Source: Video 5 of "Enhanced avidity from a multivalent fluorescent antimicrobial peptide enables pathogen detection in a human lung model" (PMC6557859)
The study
The authors made a three-branched version of a fragment of the antimicrobial peptide ubiquicidin carrying the dye NBD (NBD-UBIdend), and test it against the single-chain version (NBD-UBI) as a probe for bacteria in the lung. NBD is environmentally sensitive: dim in water, brighter in hydrophobic surroundings such as a membrane.

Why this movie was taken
It is part of the test in whole human lungs, freshly explanted from cystic fibrosis (CF) patients undergoing transplantation. Through a bronchoscope, probe was instilled into a distal segment and an imaging fibre (optical endomicroscopy, 488 nm excitation) was passed into the alveolar region. The first and last frames are labelled "NBD-UBIdend, CF Lung"; the paper gives 2 µM for this probe in these lungs. Single panel, one green channel: NBD fluorescence plus any tissue autofluorescence (the paper notes that human lung elastin autofluoresces). No separate bacterial stain is shown. Scale bar 50 µm. Frame interval and time since instillation are not stated.

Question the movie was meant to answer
What fluorescent signal is seen in the distal CF lung after this probe is instilled, and is there any that could be attributed to bacteria?

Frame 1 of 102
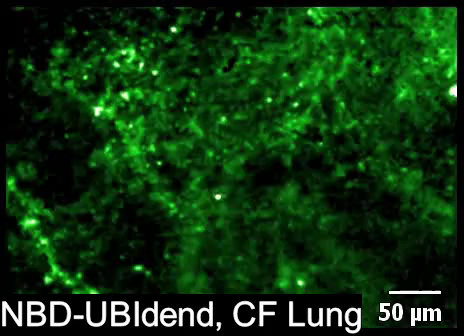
The distal lung is a foam of air sacs whose thin walls carry capillaries and elastin fibres, coated by a film of fluid and surfactant and patrolled by macrophages. In CF, defective CFTR leaves the airway mucus dehydrated and poorly cleared, so bacteria, typically *Pseudomonas*, persist in plugs rich in neutrophil debris and DNA. The cationic NBD-UBIdend should bind the anionic bacterial envelope and brighten as NBD enters its lipid. Host membranes, surfactant or debris could also light it up, and elastin glows without it.

At the start, this segment already gives a signal of two kinds. A diffuse, irregular mesh with dark gaps fills much of the field, and a brighter, beaded strand crosses one corner; the strand is probably an elastin-rich wall or fibre, while the mesh could be collapsed or inflamed tissue, secretions, or both. Open, rounded alveoli are hard to make out. Compact bright puncta, some clustered and others isolated, stand out from this background. They span roughly 5 µm, larger than a single bacterium, but a fibre bundle cannot resolve one rod and would spread it over a core or more. They are therefore candidates for labelled bacteria or small aggregates, though labelled debris or autofluorescent granules in host cells remain possible.

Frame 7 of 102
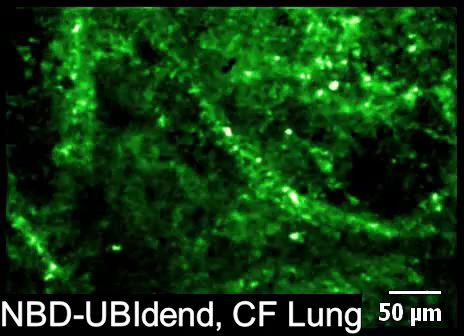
Distal lung tissue slides and deforms against the fibre tip here, probably pushed by the fibre or by handling of the explant, and bare alveolar structure comes into contact with it. The brightest punctum and the clumps around it travel together by about 100 µm, mostly over the first few frames, then settle, while the beaded strand at the opposite corner barely shifts. The tissue therefore shears rather than moving as one sheet.

The move brings a long, curved wall into view, edging a dark space roughly 100 µm across, probably an air-filled alveolus or duct. This corrects my first impression that no open airspace could be made out, and its fibrous, ribbon-like look supports elastin in the walls. Puncta lie along that wall and crowd in the hazy material beyond the airspace. Most keep company with their surroundings, so they are probably adherent or embedded, which fits bacteria in secretions but equally labelled debris or cells. The brightening reflects new tissue entering focus, not evidence of fresh probe binding.

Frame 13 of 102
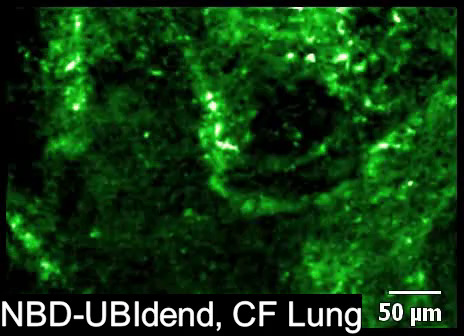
An air space slides across the fibre tip and deforms, probably because the fibre or the explant was moved. The tissue holds nearly still until the last two frames, then shifts abruptly. The cavity travels roughly 100 µm, while the bright puncta in the neighbouring haze move only about 35 µm, so the compliant tissue between them is squeezed. The once gently curved wall now bends sharply, and arcs of tissue enclose the cavity. This strengthens the reading of an alveolus or small duct. The doubled arc below could be a fold or a second wall at a slightly different depth.

The bright puncta near the cavity keep roughly their arrangement, consistent with attachment or embedding. Faint specks inside the lumen could be bacteria, debris or cells.

The corner strand and the straight band beside it stay in place through this second shift, so my earlier elastin and shear reading is less secure: they may be material stuck to the fibre.

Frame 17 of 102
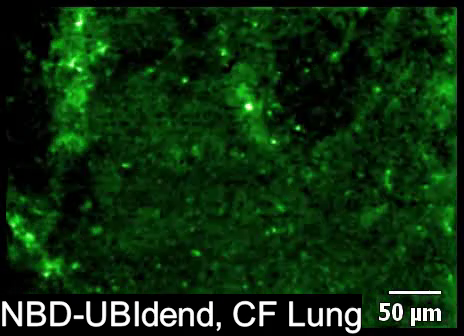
The alveolar wall slips out of the fibre's shallow focus, and a more even, hazy material speckled with small particles takes its place. The change is abrupt: within one frame the curved and doubled arcs and the crowd of bright puncta beyond them vanish. A dim stretch of the probable wall stays beside the dark airspace and then drifts about 20 µm over the last frames, carrying one bright punctum that is probably attached.

The corner strand and straight band keep their place and brightness. That argues against bleaching or probe release as the cause of the dimming, and makes material stuck to the fibre more likely.

The haze is probably fluid or thin secretions over the tissue, or out-of-focus tissue light. Its specks, unlike the wall punctum, are hard to match from frame to frame, as expected of freely suspended particles. They could be unattached bacteria, but labelled debris, surfactant lipid or noise would look similar, and no directed swimming can be made out.

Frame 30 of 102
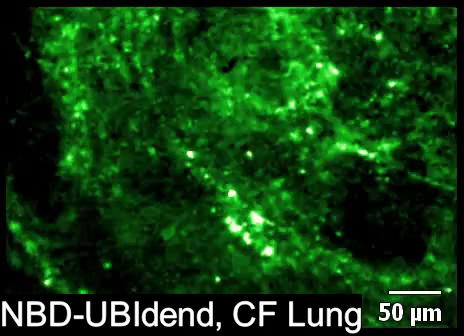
Alveolar tissue is pressed back against the fibre tip, and its walls carry more bright puncta than in any earlier view. At first contact weakens further: the remaining wall and dark airspace give way to speckled haze, crossed only by small clumps and isolated particles. A blurred clump then appears and, over the last few frames, sharpens as it shifts by tens of micrometres, alongside a curved wall and an airspace roughly 90 µm across. Branching septa now partly separate this space from a second dark one, supporting alveoli or ducts, though not necessarily those seen before.

About half a dozen puncta, some near 10 µm, form a group along the wall. That is too large for single rods, so bacterial aggregates, autofluorescent macrophages, or phagocytes holding labelled bacteria or debris are all plausible. The brightening accompanies refocusing and contact, so it does not show new binding.

The corner strand and band now change outline, so if they are stuck to the fibre, they are only loosely held; compressed tissue is again possible.

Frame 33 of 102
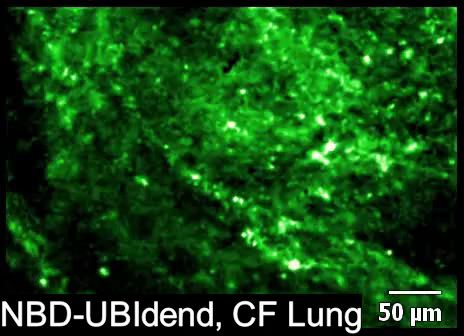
The alveolar tissue keeps sliding and flattening against the fibre tip, and the airspace beside the puncta-bearing wall partly closes. The wall's brightest lower punctum moves about 30 µm toward the lumen side, and the septum on the airspace's far flank shifts by a similar amount. The near edge of the dark lumen retreats about twice as far, with hazy, textured material replacing it. The walls are therefore probably being compressed or folded into view; secretions moving in would look similar. A faint arch appears briefly where the lumen is closing, which fits a fold.

The puncta stay roughly aligned along the wall, strengthening the case for attachment, but several fade while a pair near the opposite septum swells and brightens over one or two frames. Such opposite changes are better explained by depth and contact than by probe uptake. They also make apparent size, including the 10 µm I cited, a weak guide to whether these are bacterial aggregates, host cells or debris.

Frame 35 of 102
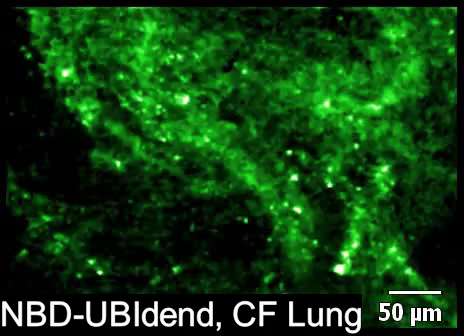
The pressed alveolar tissue slides and then slips abruptly into a new arrangement against the fibre. Over the first frame, the wall puncta and the bright pair near the opposite septum shift together by about 30 µm, still attached or embedded, while the lumen that had been closing stays narrow. In the next frame, a broad, hazy septum borders a dark airspace more than 100 µm across. It opens on the opposite side of the tissue from the closing lumen, so it is probably a neighbouring space brought into contact rather than the same one reopening. A narrow gap separates the septum from a steep strip studded with bright puncta. That strip is probably the old puncta-bearing wall swung upright, because its brightest lower punctum has a close match there, but a new plane or region coming into contact is also possible.

The bright pair can no longer be identified, so its brightness depended on contact and depth. Smaller, separate puncta now appear between the septa, and could be bacteria, debris or host granules.

The corner strand first moves with the tissue and then breaks into specks, which weakens my suggestion that it was stuck to the fibre.

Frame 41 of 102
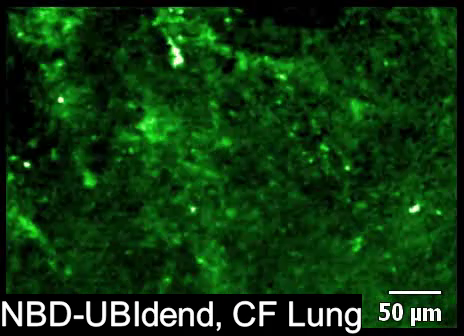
The distal tissue rests almost still against the fibre, then slips abruptly, and the puncta-bearing walls give way to hazy material. Through most of the interval the broad septum, the studded strip and many puncta keep their arrangement, supporting attachment or embedding. Some puncta on the airspace margin brighten after a small shift, more likely a contact or focus change than new binding.

In the slip, the strip's lower end jumps roughly 80 µm while puncta in the upper tissue barely move, and oblique bands replace the lower airspace. The displacement grows progressively down the field, from almost none to about 30 µm near the middle, as it would if the fibre scans line by line while the tissue starts to slide partway through a frame. Real shearing or folding may contribute, but this frame is weak evidence for it, and some shear I inferred earlier may be exaggerated.

One frame later, haze covers most of the former airspace, probably secretions, fluid or defocused tissue. The few isolated puncta cannot be matched to earlier ones. A bright, tailed clump about 25 µm long could be the strip's displaced end, a bacterial aggregate, or labelled debris or host cells.

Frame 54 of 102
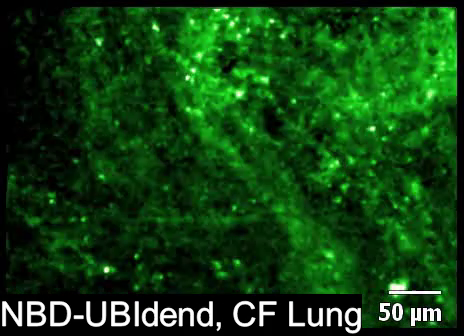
The distal tissue comes back into contact with the fibre after a spell of haze, and the puncta-rich material returns with it. Over the first half, the haze only drifts. At least one compact punctum can be followed, moving some 15 µm, so some particles here are slow or trapped, as in viscous CF secretions, rather than swimming.

Contact then returns abruptly: a clump of puncta and a broad oblique band appear, are briefly replaced by a dark airspace beside a studded wall, and then return in a similar arrangement. A 15–20 µm bright clump leaves and regains nearly the same place, suggesting back-and-forth tissue displacement with the puncta attached or embedded. The band is probably a compressed septum.

The many scattered puncta fit bacteria in secretions or on walls, but labelled debris and host-cell granules remain open. Their increase tracks contact, not demonstrable binding. A small dark gap stays put throughout, so it is probably a fibre defect, not an airspace.

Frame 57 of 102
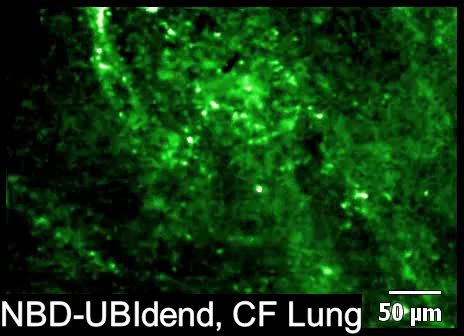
The distal tissue slips abruptly, then settles into a steadier contact. In the first step the upper part of the oblique band and the bright haze beside it give way to a rounded, textured patch about 100 µm across, with a thin strand appearing beyond it. The patch could be a mucus plug, inflamed tissue or a wall seen face-on. Over the next two frames the strand brightens and looks double in places, studded with puncta, while hardly moving. That fits an elastin-bearing septum or fold pressed into focus, not new probe binding.

Two bright puncta beside the patch hold their places within a few micrometres across the last three frames, so they are probably attached or embedded. A brighter pair nearer the strand cannot be matched reliably, and a compact punctum of about 5 µm appears suddenly in the final frame. These may be loose bacteria, aggregates or debris, or simply material crossing the focus. A dark cleft widens beside the patch, probably as tissue separates. The small fixed gap stays put, supporting a fibre defect.

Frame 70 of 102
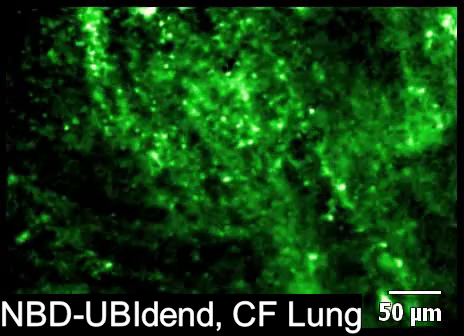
The distal tissue now rests in its steadiest contact with the fibre so far, creeping rather than slipping. After an early shift, the puncta on the oblique tissue edge by the cleft have drifted about 20 µm and the group below it about 10 µm in the same direction, so they are probably anchored in wall or sticky secretions. A short beaded spur hangs from that edge into the cleft and persists, as a mucus thread or tissue shred might.

The compact punctum that appeared last time leaves its place at once, and a similar one lies about 50 µm away although the tissue around it moves only a few micrometres. If it is the same object, it is loose. It then drifts about 25 µm against the creep of the tissue before holding within roughly 10 µm and dimming at the end, so it probably slipped through secretions until it lodged. Held particles also flicker in place, more likely from changing depth than from probe binding.

A hazy mass with a rounded border brightens on the far side, and an elongated particle of about 12 µm appears near the dark space and stays. The latter is too large for one rod; an aggregate, fibre fragment or debris could explain it.

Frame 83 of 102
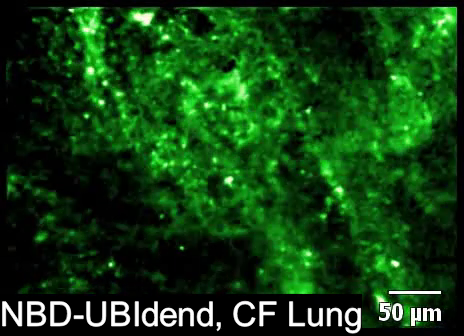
The distal lung tissue stays pressed against the fibre, and most puncta hold their places, which strengthens the case that they are embedded in wall or sticky secretions. The compact punctum I saw dimming is bright again within a few micrometres of its old position, and the beaded spur still hangs from the oblique edge.

Brightness redistributes: puncta in the central patch fade while, by the end, the strand resolves into separate bright spots. Slight tilting or depth change explains this better than bleaching or new binding. The far mass keeps its rounded lower border, but the puncta and short streaks at its top come and go, so they probably lie at slightly different depths.

The elongated particle I called stationary drifts about 15 µm and looks rounder, while a neighbouring punctum barely moves, so it is probably loosely held. This stability still cannot separate bacterial aggregates from labelled debris or autofluorescent host granules.

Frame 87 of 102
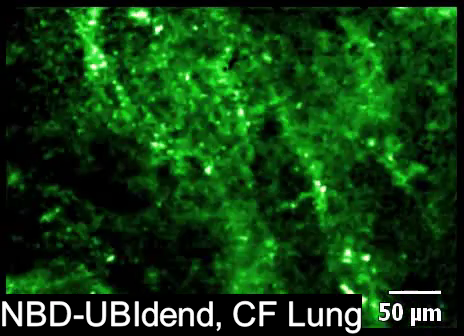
The distal tissue creeps only slightly for two frames, then is dragged sideways over the last two, unevenly. The puncta near the left strand shift by less than about 10 µm, while the compact central punctum moves roughly 20 µm and the bright puncta flanking the cleft about 30–35 µm. The tissue is therefore shearing and compressing, with the puncta still carried along as embedded or adherent objects.

The beaded spur is the clearest new evidence: it swings from hanging into the cleft to reaching across it and looks longer, while its root stays on the tissue edge. That fits a flexible, sticky tether, probably a mucus strand or tissue shred stretched as the tissue moves. An elastin fibre or a thread tilting into focus could look similar.

The far mass loses its rounded border and a branched, puncta-bearing strand appears beside it, so that border probably depended on contact or depth. A dim neighbour of the lower bright punctum also brightens as the tissue shifts, again without demonstrable new binding.

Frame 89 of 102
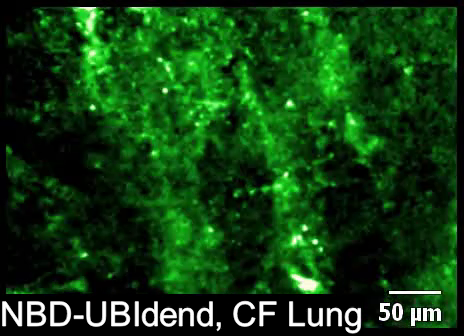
The dragged distal tissue keeps sliding in the same direction, still unevenly. The central punctum and the lower puncta beside the cleft travel about 50 µm over two frames, and the puncta at the spur's root about 35 µm, while the left strand hardly moves. The strand and the shifting far mass lie at similar heights, so line-by-line scanning alone cannot explain the difference: either the tissue really compresses, or the strand is caught on the fibre.

The spur rides along without swinging back and breaks up into a row of beads. That keeps a mucus thread or tissue shred carrying labelled particles plausible; a chain of bacteria is possible but unproven.

The lower bright pair resolves into four or five spots, so some large puncta are clusters, as expected of bacterial aggregates but also of debris or granules within a phagocyte. The intense clump below them, about 25 µm long, was already partly visible and mostly slides into view, so its appearance is not evidence of fresh binding.

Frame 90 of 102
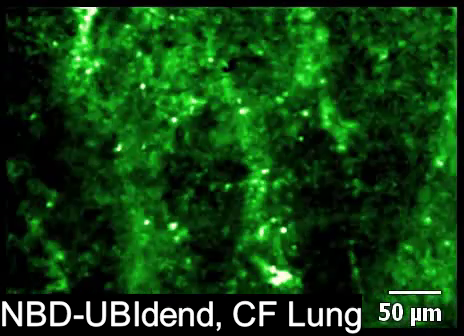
The distal tissue keeps sliding the same way, bringing a puncta-bearing, hazy border into view beyond a dark space about 80 µm wide. That is probably another airspace and wall, though secretions could also form the border. Its signal arrives by movement, not demonstrable binding.

Displacement remains uneven: the compact central punctum moves about 35 µm, those beside the cleft mostly 25–35 µm, and another bright punctum in the same patch only about 20 µm. The left strand now shifts too, perhaps 15 µm along its middle but little at its upper end, so if it was caught on the fibre, it is giving way. The small fixed gap stays put while tissue passes, strengthening the fibre-defect reading.

The beaded spur rides with its root and stays about 40 µm long, though an inner bead fades. It is therefore not visibly stretching further, as a slack mucus thread or tissue shred might behave. The intense lower clump keeps its tapered tail and travels with the neighbouring cluster, so it is probably attached; bacterial aggregate, debris or host cells all remain possible.

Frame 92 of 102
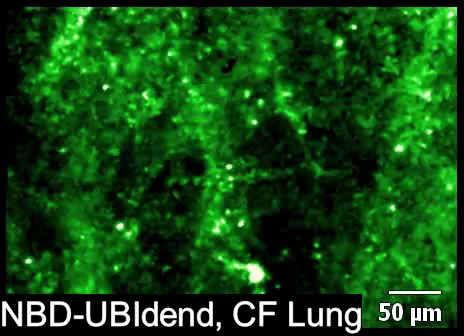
The distal tissue keeps sliding past the fibre, slower in the second step than the first, and its parts still move by different amounts. The compact central punctum travels about 55 µm, the cluster beside the cleft about 40 µm and a bright pair on the tissue beyond it about 50 µm, while another bright punctum in the central patch goes about 35 µm. The left strand's middle shifts about 20 µm, so it is giving way further.

The intense clump moves only about 25 µm and rounds up, while the tip of its tail moves farther and the tail lengthens. It no longer keeps pace with the neighbouring cluster; it is probably sticky material, loosely tethered and being stretched, and could still be bacteria, debris or host cells.

A fine, branched thread now spans the dark space from the broken end of the far strand, in rough line with the beaded spur. It could be mucus or a thin elastin-bearing septum coming into focus. More puncta-studded border slides in beyond, its brightness mostly reflecting new tissue in view, not demonstrable probe binding.

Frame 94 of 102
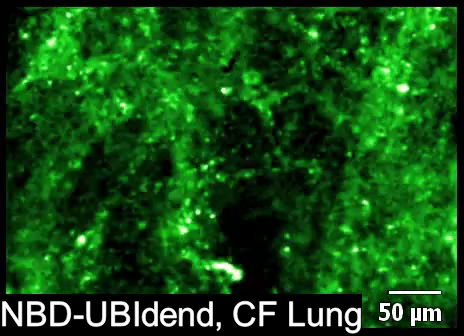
The distal tissue keeps sliding the same way, but more slowly and less unevenly: most matched puncta travel about 20–30 µm over two roughly equal steps, and one near the lower left goes about 40 µm. The cluster beside the cleft and a bright punctum on the far border both follow, so anchored particles remain the best reading.

The intense clump is drawn from a rounded blob into a curved body about 35 µm long, while its tail stays joined to the tissue. Its free end lags slightly, as sticky, deformable material would if pulled by an attached root; rotation or a depth change could contribute. A rigid single particle is unlikely, but mucus with bacteria, debris or host-cell remnants all still fit.

The branched thread breaks into faint specks and the beaded spur becomes discontinuous, probably by leaving focus, though tearing is possible. A ring about 15 µm across appears at the far strand's upper end. A host cell such as a macrophage would fit, but one frame cannot establish it.

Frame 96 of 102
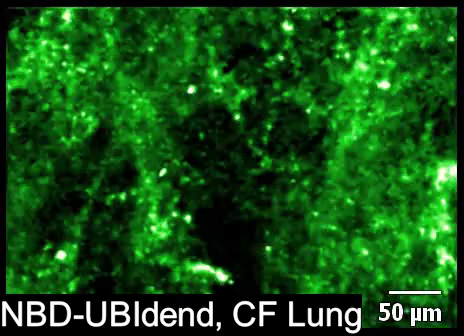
The distal tissue is still sliding across the fibre in the same direction, but it is losing speed. Most matched puncta travel about 15–20 µm in the first step and 7–15 µm in the second, as expected of compliant lung settling after a push or pull. Overall, a bright punctum in the tissue at the upper end of the airspace moves about 35 µm, the cluster beside the cleft 25 µm and the far border's bright punctum 20 µm, so anchored particles remain the best reading. The compact central punctum I had been following can no longer be identified.

One bright punctum at the old spur root probably goes about 40 µm and ends as a compact, elongated body roughly 9 µm long. It may be loosely held; an aggregate or debris is likelier than one rod.

The intense clump thins while staying joined to its tail, again fitting soft, sticky material. The ring I tentatively called a macrophage does not persist recognisably, so that suggestion loses support. Very bright, lumpy material enters beyond the far border; it could be bacteria-laden secretions, debris or host cells, and its arrival reflects sliding, not demonstrable binding.

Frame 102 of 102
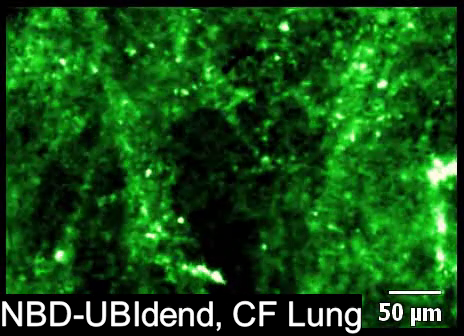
The distal tissue comes almost to rest, as compliant lung would once a push or pull ends. Most remaining motion comes in the first two steps: the elongated body moves about 14 µm overall and the bright punctum at the airspace's upper end about 8 µm, while the far border's bright punctum barely shifts. The near wall draws slightly away, so the airspace widens and its lumen looks cleaner as faint specks leave focus.

With little motion, the punctum at the airspace's upper end dims and resolves into two or more spots, supporting clusters. The intense clump stays joined to its tail and looks more beaded, like sticky material holding particles.

The lumpy material beyond the far border settles into a bright mass above a narrow strip roughly 80 µm long, so I should add an autofluorescent elastin fibre or wall to its candidates.

Overall, this CF segment holds many persistent, mostly anchored puncta compatible with labelled bacteria or aggregates. The movie alone cannot separate them from labelled debris or autofluorescent host material, nor show probe binding.

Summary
The distal CF lung is soft, thin-walled tissue whose airspaces can hold sticky secretions, bacteria and inflammatory cells. NBD-UBIdend should brighten when its NBD enters bacterial lipid, but host membranes or debris could light it too, and elastin glows unaided. No clock is given, so times are frame numbers.

Bright puncta over a hazy mesh are present at frame 1. Tissue then shifts against the fibre, bringing curved walls and probable airspaces into view (frames 2–13). Contact fades to speckled haze from frame 14, returns with puncta-bearing walls by 27–33, slips again at 40–41 and recovers by 54–57. Frames 57–83 are the steadiest: most puncta hold their places or creep with the tissue. From about 85 the tissue slides unevenly, stretching a beaded spur and a bright clump, and nearly stops by 102, beside a dark airspace and newly arrived bright material. Brightness follows contact, focus and tissue entry throughout; new probe binding is never demonstrated.

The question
The movie answers this partly. It clearly shows two kinds of signal: a diffuse mesh and strands, probably walls, elastin and secretions, and many compact bright puncta and clumps, single or clustered (frames 1, 33, 57, 90, 102). The puncta are compatible with labelled bacteria or aggregates, and their persistence while tissue moves (57–83, 85–102) shows that they are real, mostly anchored objects.

Companion movies favour bacteria for the compact puncta. Dye-labelled *S. aureus* (Video 1) forms spots of about 5 µm, close to the 6 µm here. The same probe labelled "Control" (Video 2) shows walls, strands and lumpy masses but few puncta: about 1.5 per 10,000 µm², against 4 with added *S. aureus* (Video 4) and 9 here. Display scaling, tissue contact and the lungs themselves may differ. In earlier work on non-CF human lung, tissue without labelled bacteria gave autofluorescent strands but no such dots (PMC5755507).

None of this shows that these puncta are bacteria. Labelled debris, phagocytes and autofluorescent granules remain possible in a diseased lung, because there is no second stain, no view before probe and no resolution of single rods. Nor can this movie alone compare the probe with NBD-UBI.

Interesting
1. Most trackable puncta travel with walls or haze (57–102), though one compact punctum slipped about 25 µm against the tissue before lodging (58–65). Anchoring is fairly certain for most; what holds them, wall or mucus, is not. If they are bacteria, this could mean biofilm-like growth. Test by washing or DNase treatment during imaging, then matched sections with bacterial FISH.

2. The beaded spur swings and then breaks into beads (83–94), and the tailed clump, well in view by 89, elongates while staying attached (90–102). This suggests soft, tethered material such as mucus; confidence is moderate for deformability, low for composition, since tilt and depth contribute. Bright lumpy masses also occur in the Control movie, so large clumps are weaker evidence for bacteria than compact puncta. Test with mucin, DNA and elastin stains, and measured stretching of sampled plugs.

3. Some large puncta resolve into several spots (89, 102). They could be bacterial microcolonies, or macrophages or neutrophils holding bacteria or granules. Clustering is moderately sure, identity unknown. Test with pre-probe imaging, spectral or lifetime separation of NBD from autofluorescence, and co-staining lavage for bacteria and phagocytes.

